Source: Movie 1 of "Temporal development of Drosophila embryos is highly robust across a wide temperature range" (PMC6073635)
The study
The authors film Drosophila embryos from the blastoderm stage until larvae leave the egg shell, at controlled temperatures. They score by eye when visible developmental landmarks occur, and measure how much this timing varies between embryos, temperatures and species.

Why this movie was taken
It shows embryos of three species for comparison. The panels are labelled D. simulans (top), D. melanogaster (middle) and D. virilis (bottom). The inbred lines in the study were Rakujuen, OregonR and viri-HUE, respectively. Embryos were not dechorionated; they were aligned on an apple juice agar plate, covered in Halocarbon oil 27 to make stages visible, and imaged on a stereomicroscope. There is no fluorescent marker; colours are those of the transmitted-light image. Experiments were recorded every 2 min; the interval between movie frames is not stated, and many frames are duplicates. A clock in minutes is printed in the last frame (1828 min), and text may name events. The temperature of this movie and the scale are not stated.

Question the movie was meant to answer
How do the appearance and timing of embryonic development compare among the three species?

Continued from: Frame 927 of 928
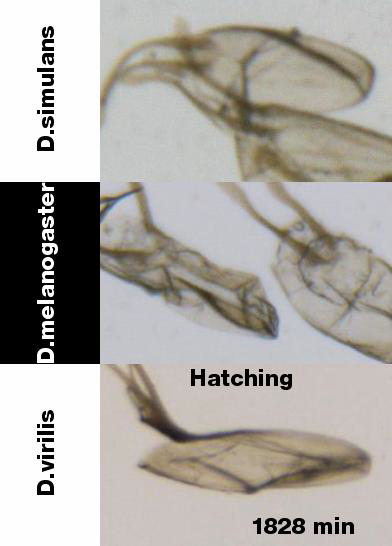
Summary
Each embryo turns a yolk-filled single-layered blastoderm into a crawling larva by folding, extending and retracting the germ band, enclosing yolk in a midgut, building muscle and filling its tracheae with gas. Timing runs from the cephalic furrow (0 min). In D. melanogaster, the germ band extends fastest before about 64 min; labels then mark retraction at 320 min, head involution at 440, midgut broadening at 632, muscle contraction at 800, tracheal filling at 1124 and hatching at 1284. D. simulans is labelled at 292, 392, 576, 944, 1092 and 1256 min, and D. virilis at 380, 604, 912, 1276, 1624 and 1816 min. Tissue movements support many labels in all three: the tail edge retreats along the dorsal side, the yolk window on the back closes, clefts divide the midgut, dark airways spread from the posterior, and larvae emerge head first. Cell behaviours and molecular drivers are known from other work, not resolved here.

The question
The movie answers largely. All three embryos pass through the same labelled landmarks in the same order, and share a general appearance apart from egg shape, appendage number and opacity (frame 1). D. simulans runs slightly ahead of D. melanogaster at every label except contraction, by about 30–55 min, though not during germ band extension. D. virilis is slower: retraction onset at about 1.2 times the D. melanogaster time (frame 203), retraction end, head involution, midgut broadening, midgut clefts, filling and hatching at about 1.4–1.5, and contraction at about 1.6 (frame 667). Frame 313 shows D. virilis just finishing retraction while the others have compact midguts, and frames 667 and 927 the hatching gap. An earlier study also found slower D. virilis development with conserved relative timing across species [PMC3998915]. One embryo per species, unstated temperature and eye-scored onsets mean that variation and exact proportionality cannot be judged.

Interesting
First, D. virilis spends about 224 min between the retraction and head involution labels, against 120 in D. melanogaster and 100 in D. simulans. Its tail edge shows why: most of the withdrawal takes about 150 min, from 432 to 584, against 72 min in each of the others. The edge begins to creep near its label, so that label is probably not far too early; retraction seems to start relatively early and run slowly. Confidence is moderate. Membrane-labelled embryos of both species at one temperature would test it.

Second, filling to hatching takes about 160 min in D. simulans and D. melanogaster and about 190 min in D. virilis, less than the 230 min that a 1.4-fold slowing would predict. This late step may not scale with total development, perhaps because behaviour or neural maturation sets it. Confidence is low, because hatching time is known to vary widely between embryos [PMC3998915]. Frequent imaging of many embryos would decide.

Third, D. simulans contraction is scored at 944 min, 144 min after that of D. melanogaster, although D. simulans leads at every other scored landmark. Its internal movement rises sharply at about the same time without a change in its transparency, so strong movement really does begin late in this embryo. Weak twitches before then could still have been missed, so a shift in muscle or neural timing is possible but unproven, with low to moderate confidence. Fast imaging of dechorionated embryos with muscle calcium reporters would separate them.

